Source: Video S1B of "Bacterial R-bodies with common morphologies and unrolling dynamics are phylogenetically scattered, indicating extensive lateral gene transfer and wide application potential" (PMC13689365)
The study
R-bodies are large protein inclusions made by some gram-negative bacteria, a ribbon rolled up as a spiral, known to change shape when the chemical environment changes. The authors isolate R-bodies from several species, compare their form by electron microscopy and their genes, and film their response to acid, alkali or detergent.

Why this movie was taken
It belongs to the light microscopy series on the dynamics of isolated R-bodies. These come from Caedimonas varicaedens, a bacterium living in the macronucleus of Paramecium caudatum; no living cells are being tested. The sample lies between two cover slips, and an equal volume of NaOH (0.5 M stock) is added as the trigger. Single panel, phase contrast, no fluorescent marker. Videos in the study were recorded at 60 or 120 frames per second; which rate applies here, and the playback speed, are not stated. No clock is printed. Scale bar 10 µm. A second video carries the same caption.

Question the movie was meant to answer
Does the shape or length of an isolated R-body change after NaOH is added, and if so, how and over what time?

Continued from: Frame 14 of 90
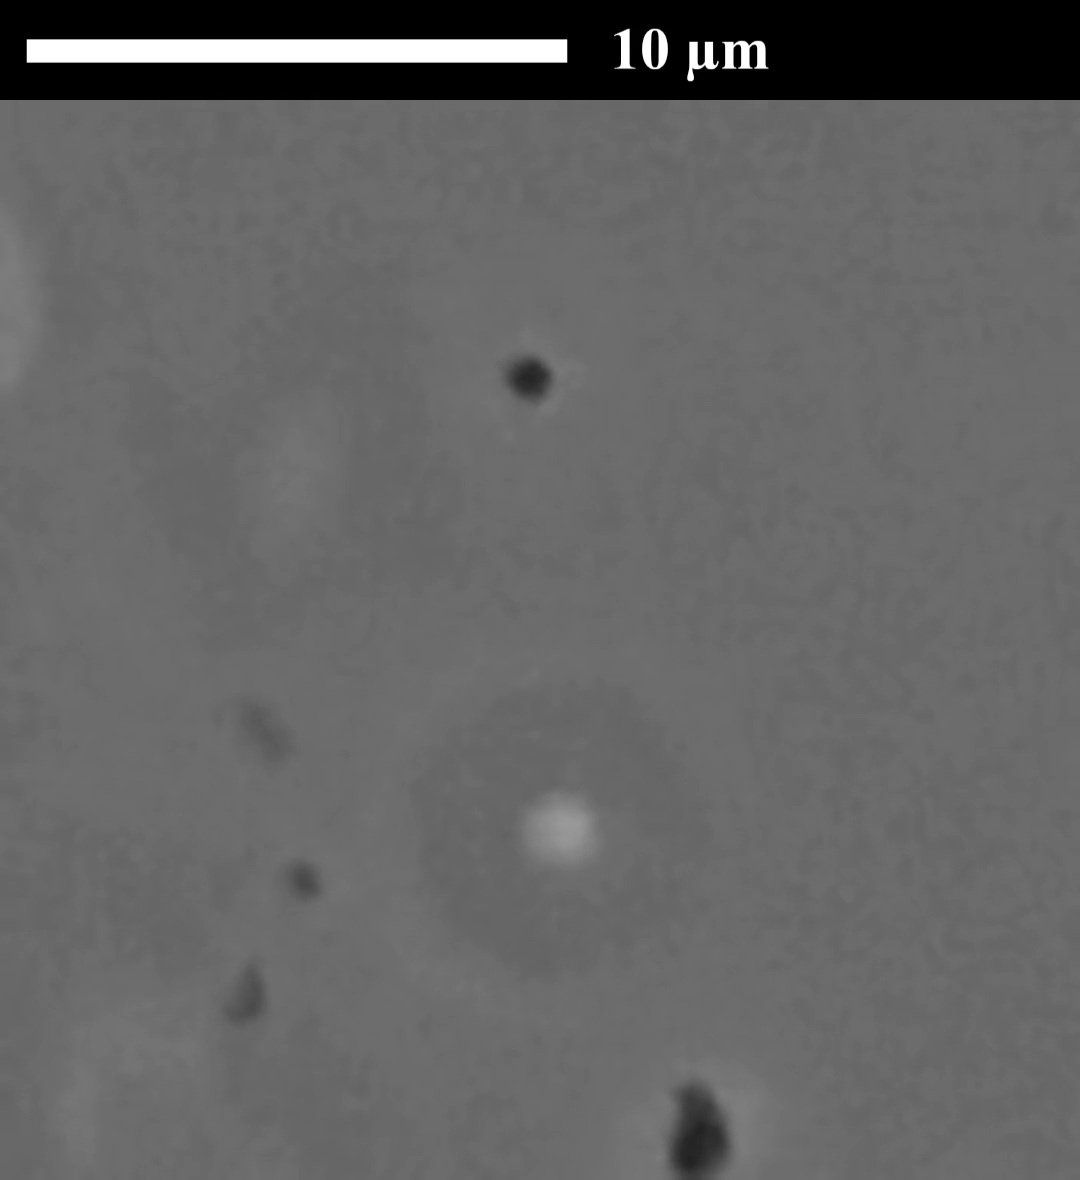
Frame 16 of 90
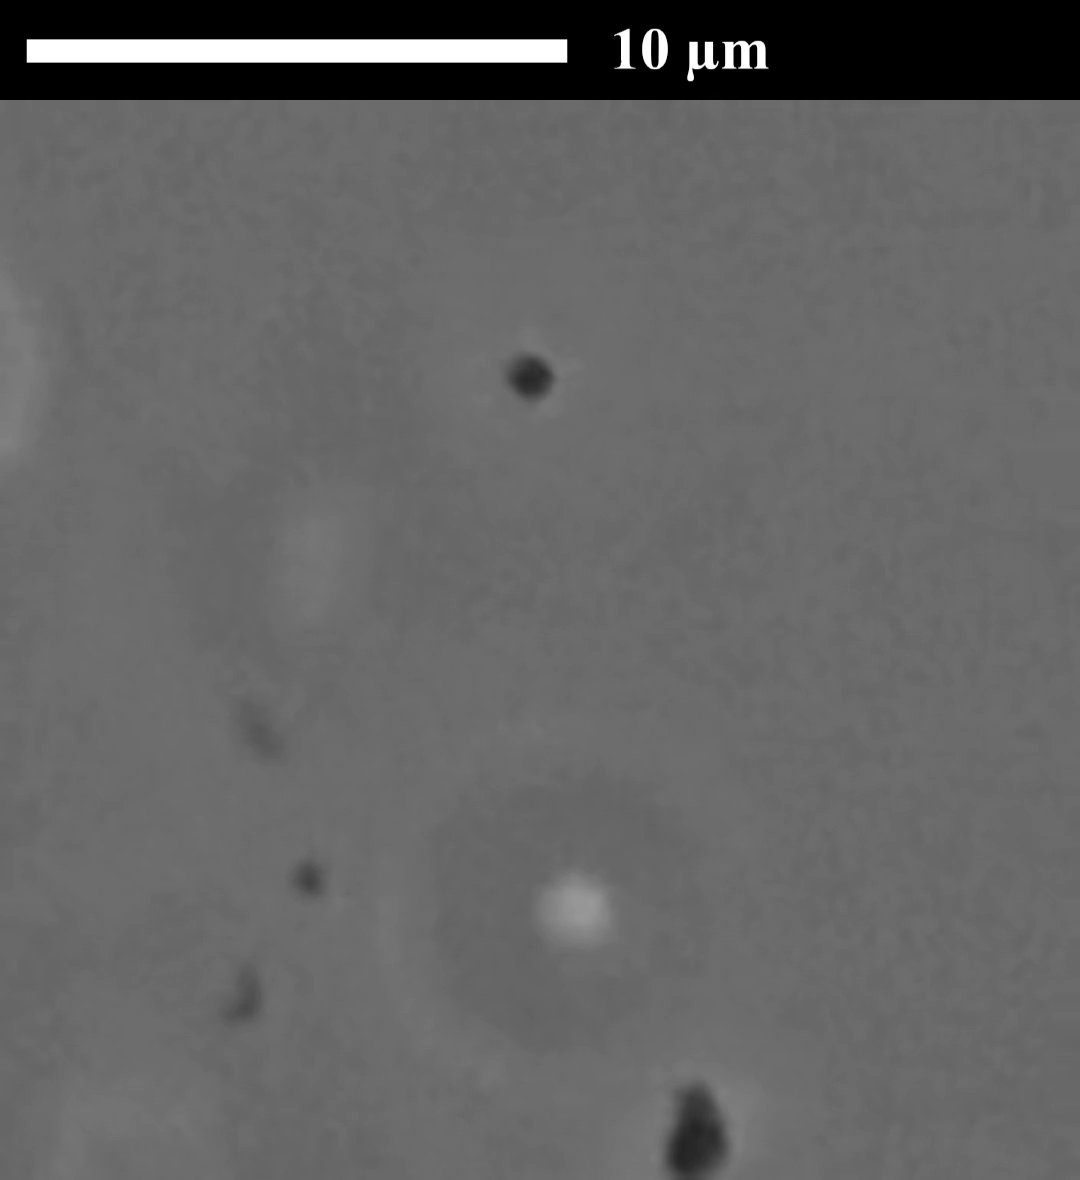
The R-bodies still hold their rolled form, with no response to alkali. The round phase-dense body keeps its place and its diameter of about 0.8 µm, and no ribbon or tube leaves any body. The smallest one turns slightly within its own outline, and the one beyond it again looks narrower and curved, a pose it has taken and lost before. This recurrence fits a loosely held body rocking about its attachment rather than a coil gaining length.

Flow continues: the in-line bright particle and the fainter one both advance about 1.5 µm, as expected if one stream of liquid carries both past the coils.

If these are consecutive camera frames at 60 or 120 per second, the whole sequence so far covers only about 0.1 to 0.3 s, so the lack of response does not yet show that the ribbon resists alkali.

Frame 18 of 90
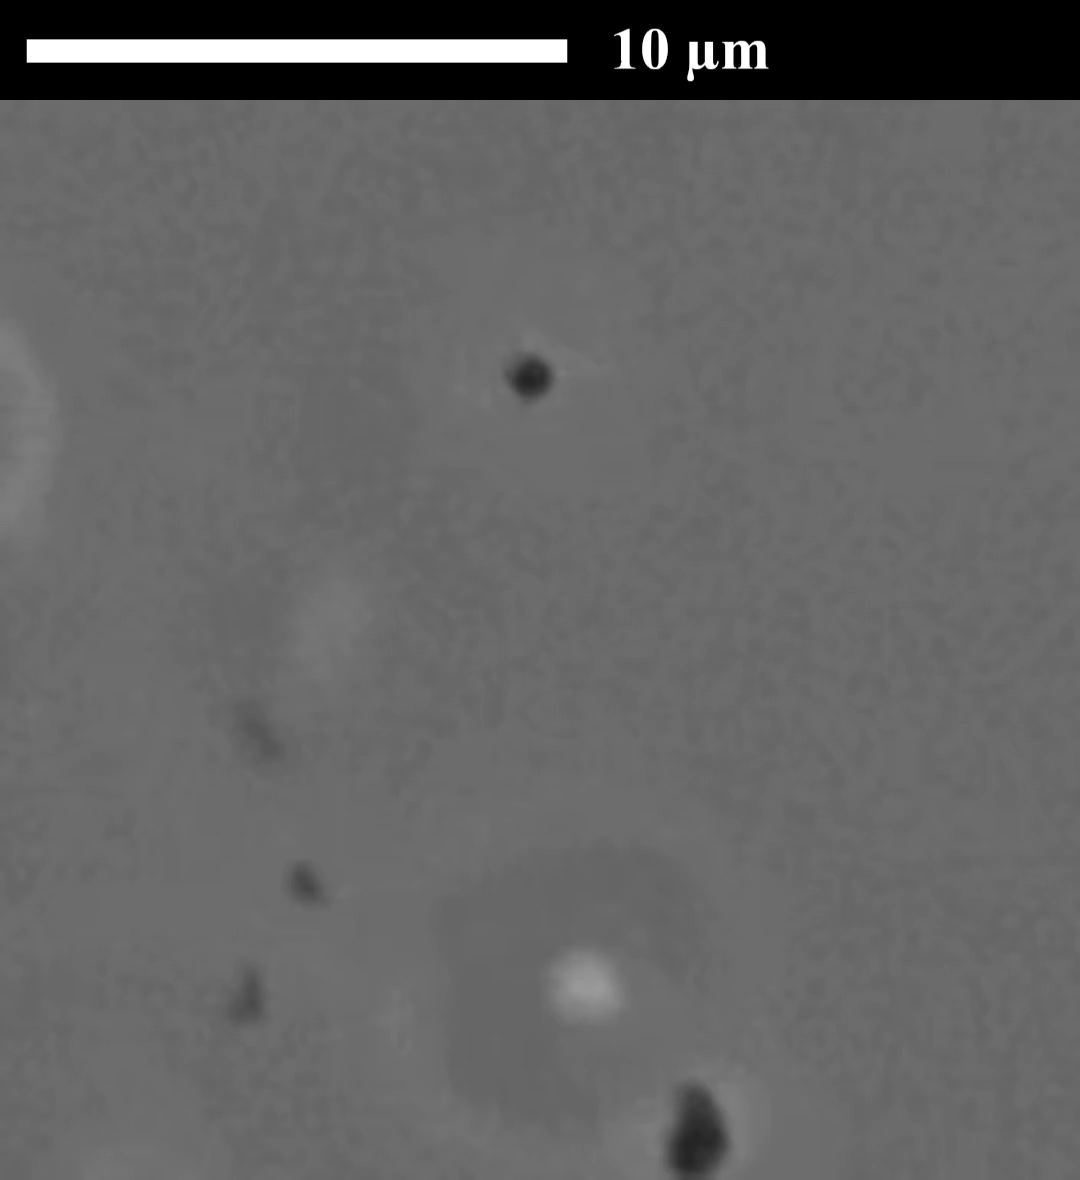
The R-bodies stay compact, with no response to alkali yet. The round phase-dense body keeps its diameter and place, the large mass keeps its outline, and no ribbon or tube leaves any of them. The smallest body turns from rounder to slanted over two successive frames, returning to a pose it held earlier, and the one beyond it straightens from its curve. Neither has gained lasting length, so both are probably still pivoting on loose attachments. A rolled ribbon is a short cylinder, which would look round end-on and oblong from the side, so tumbling alone could produce these alternating outlines.

Flow continues almost unchanged, with the bright out-of-focus particle and the fainter one each advancing about 1.3 to 1.4 µm. The bright particle is approaching the large mass in projection, but it lies at another depth, so any overlap of its halo with the mass should not be read as a change in the R-bodies.

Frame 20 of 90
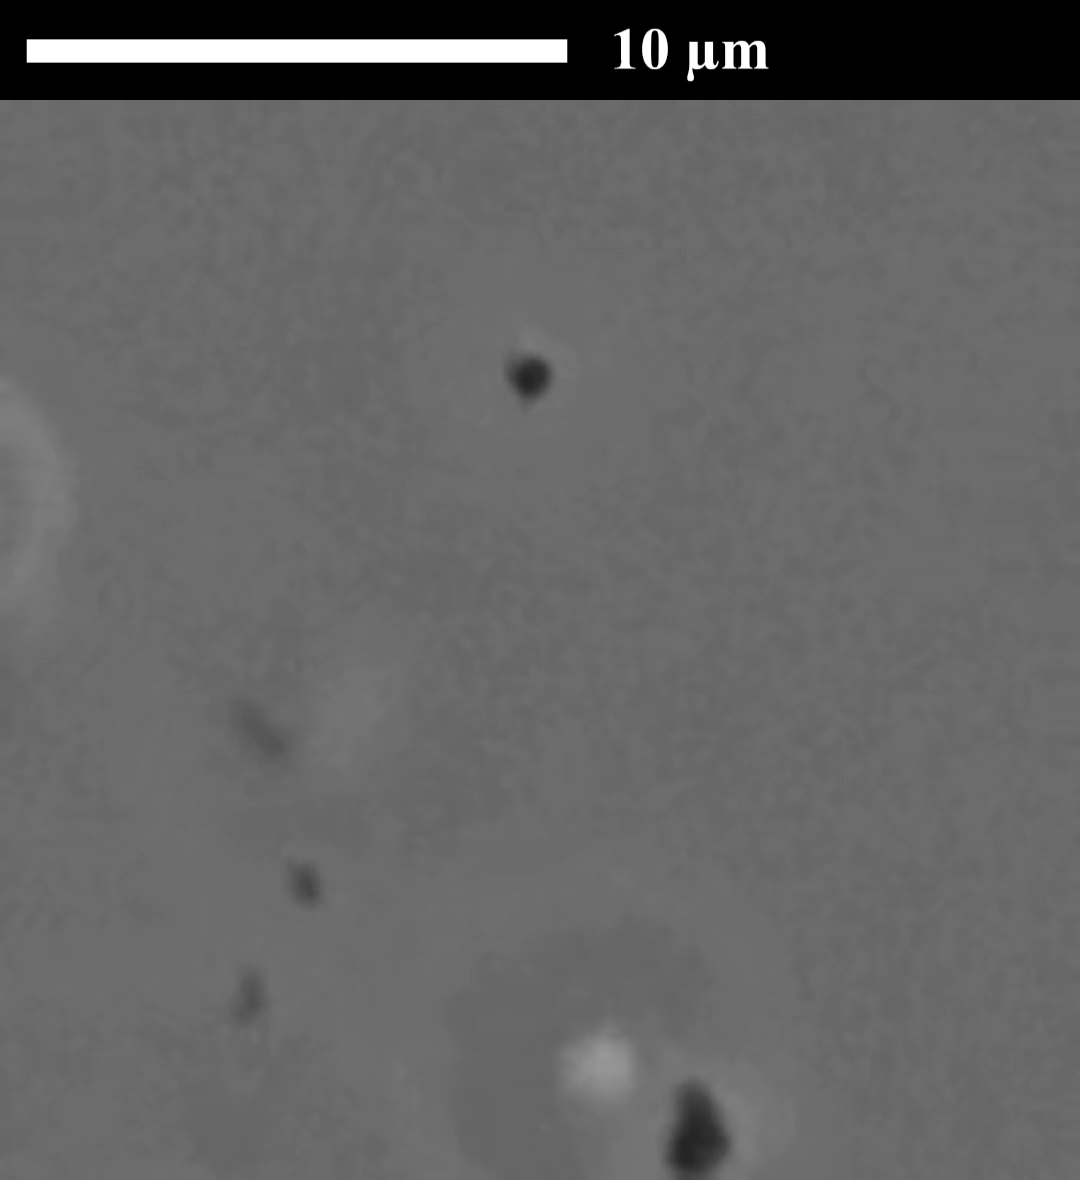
The R-bodies still hold their compact form, with no response to alkali. The round phase-dense body keeps its place and diameter, the large mass keeps its two-lobed outline, and no ribbon or tube leaves any of them. The faint elongated body looks slightly more distinct, but at about 1.5 µm it is no longer than at the start, so a small tilt or focus change explains this better than a coil beginning to open. The smallest body turns from slanted back toward a rounder outline, again reversing a pose instead of gaining length.

The liquid keeps streaming. The bright out-of-focus particle advances about 1.5 µm, and its halo now reaches the large mass without altering it. The fainter particle passes beside the elongated body at a similar pace and grows dimmer, probably drifting further out of focus. The elongated body is not dragged along, which is consistent with attachment to the glass, although the two may lie at different depths.

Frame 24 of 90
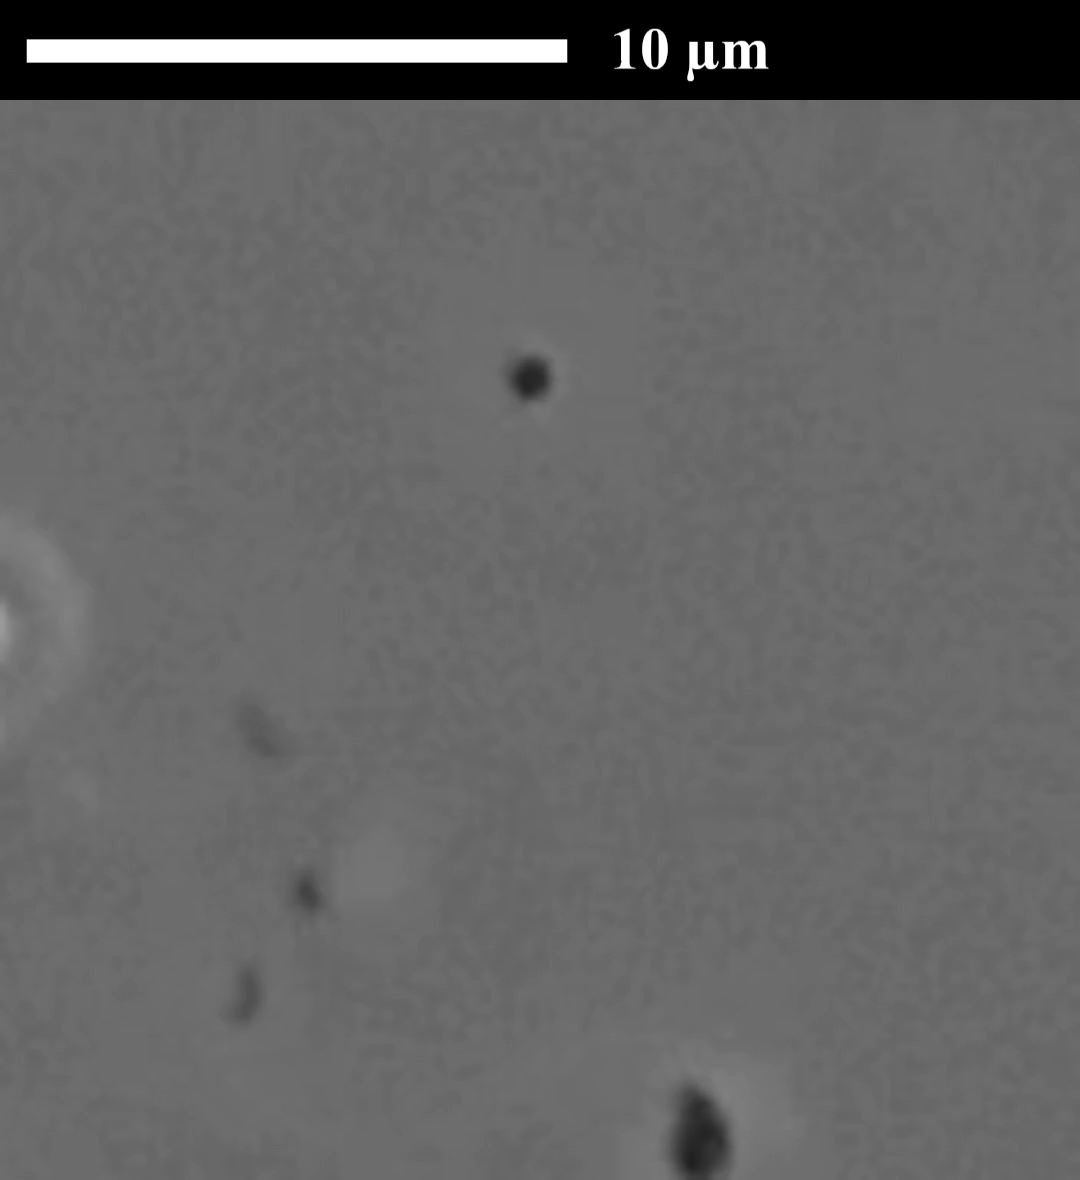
The R-bodies stay compact as the flow carries another stretch of liquid past them, and no ribbon or tube emerges. The round phase-dense body keeps its place and its diameter of about 0.8 µm. The bright out-of-focus particle passes the large mass and leaves the field without dragging it along or deforming it, so the two probably passed at different depths. The mass's outline is now smoother and its notch less distinct, which leaves the two-body reading tentative.

The fainter particle advances about 3 µm over these four frames, matching its earlier pace, and now lies beside the smallest body. That body changes its slant and has crept with the flow by about 0.15 µm, so it sits about 0.35 µm downstream of where it began. It is far too slow to be floating free, so it is probably held by a slack or yielding attachment that drag gradually takes up, and the shift is not an extension. The elongated body fades again without lengthening, so its earlier sharpening was probably a small tilt or focus change. The ringed particle at the field's edge moves a little more slowly, about 2 µm, perhaps in a slower layer. Whether this liquid is alkaline enough to destabilise the coils still cannot be told.

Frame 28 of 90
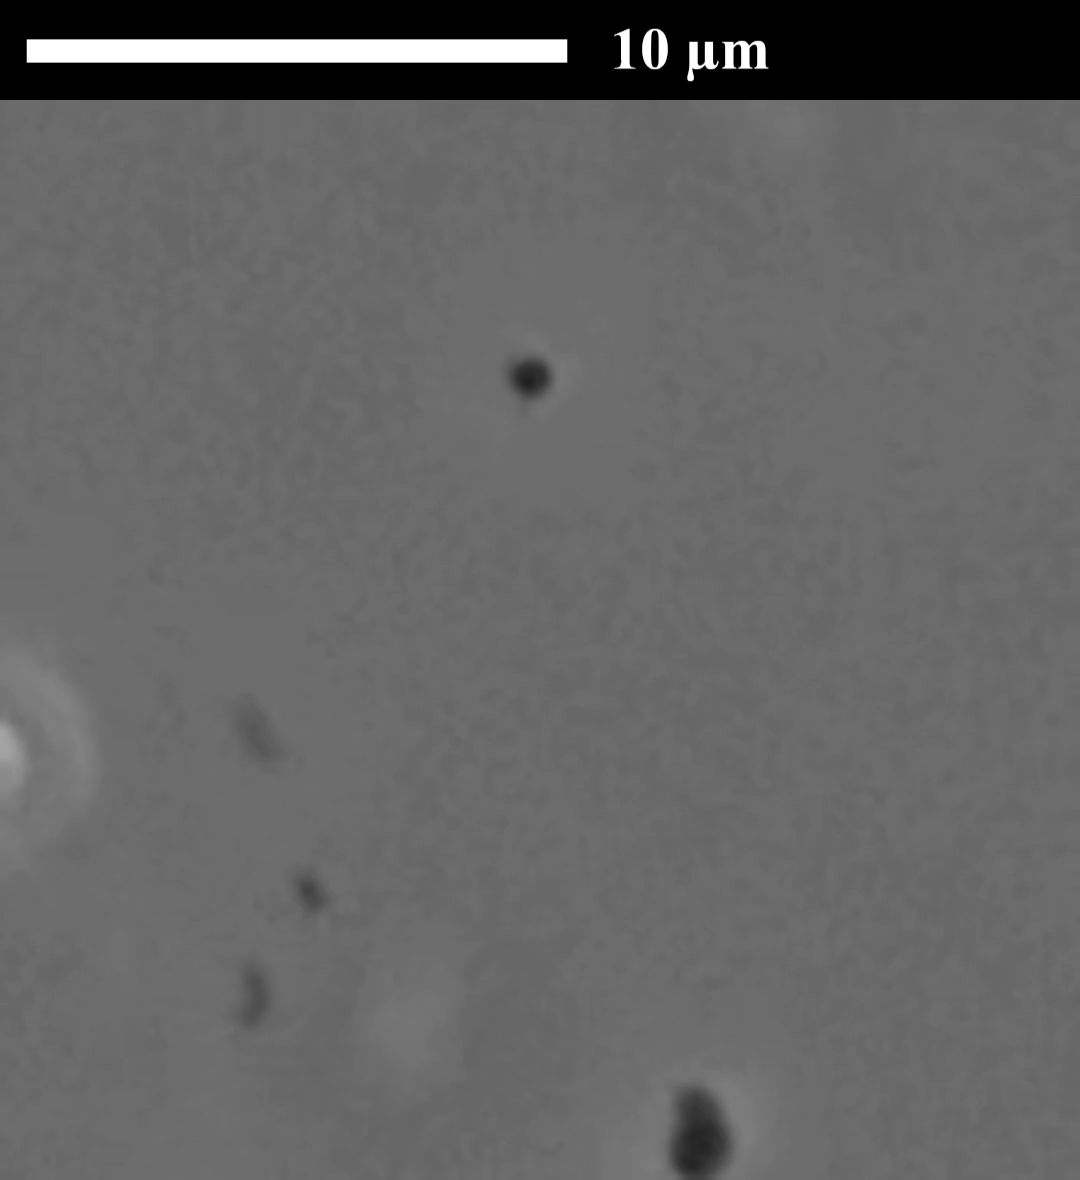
The R-bodies remain compact, with no lasting sign of unrolling. The round phase-dense body keeps its diameter and place, and the large mass keeps its outline. The curved body swings by about 0.15 µm and holds its bend over several frames without growing longer, while the smallest one becomes more slanted, as loosely attached bodies would when pivoting.

The liquid has probably been largely replaced by now. The fainter particle advances about 2.8 µm over these four frames, and at that pace the flow has crossed roughly the height of the field since the movie began, so the coils have met liquid that started outside it. That they stay closed suggests this liquid is not yet alkaline enough, or that the ribbon responds with a delay. The ringed particle covers about 2.4 µm, again somewhat less, which modestly supports a slower layer. A new faint particle appears at the upstream edge, so fresh liquid is still arriving.

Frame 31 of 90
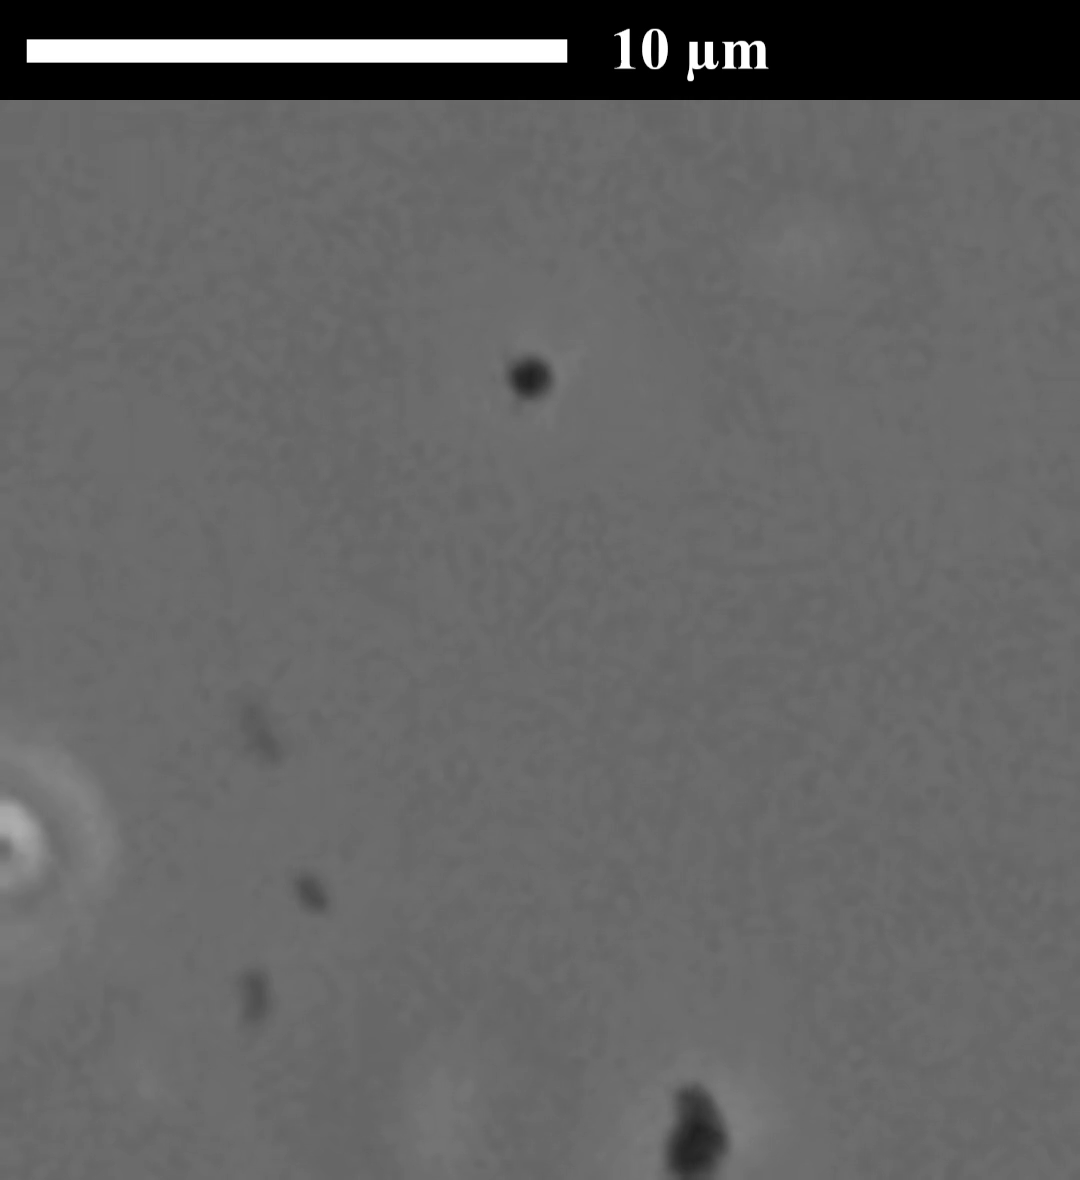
The R-bodies still hold their coils closed: no ribbon or tube emerges, and the round phase-dense body keeps its width and place. The curved body straightens and looks blunter without lengthening, so its earlier bend was probably a pose and not a lasting deformation. The smallest body stays slanted and short, and the large mass leans by about 0.1 µm as its notch sharpens, which again modestly favours two bodies in contact.

The three small bodies look slightly paler, while the round one stays dark. Loosening ribbon layers taking up water would lower a coil's phase density, but a small focus change or tilt could do the same, and the elongated body has faded and recovered before. Only a lasting loss of density or gain in length would point to alkali acting.

Flow continues, with the newly arrived faint particle advancing about 2 µm and the ringed one about 1.6 µm, so fresh liquid still reaches the coils.

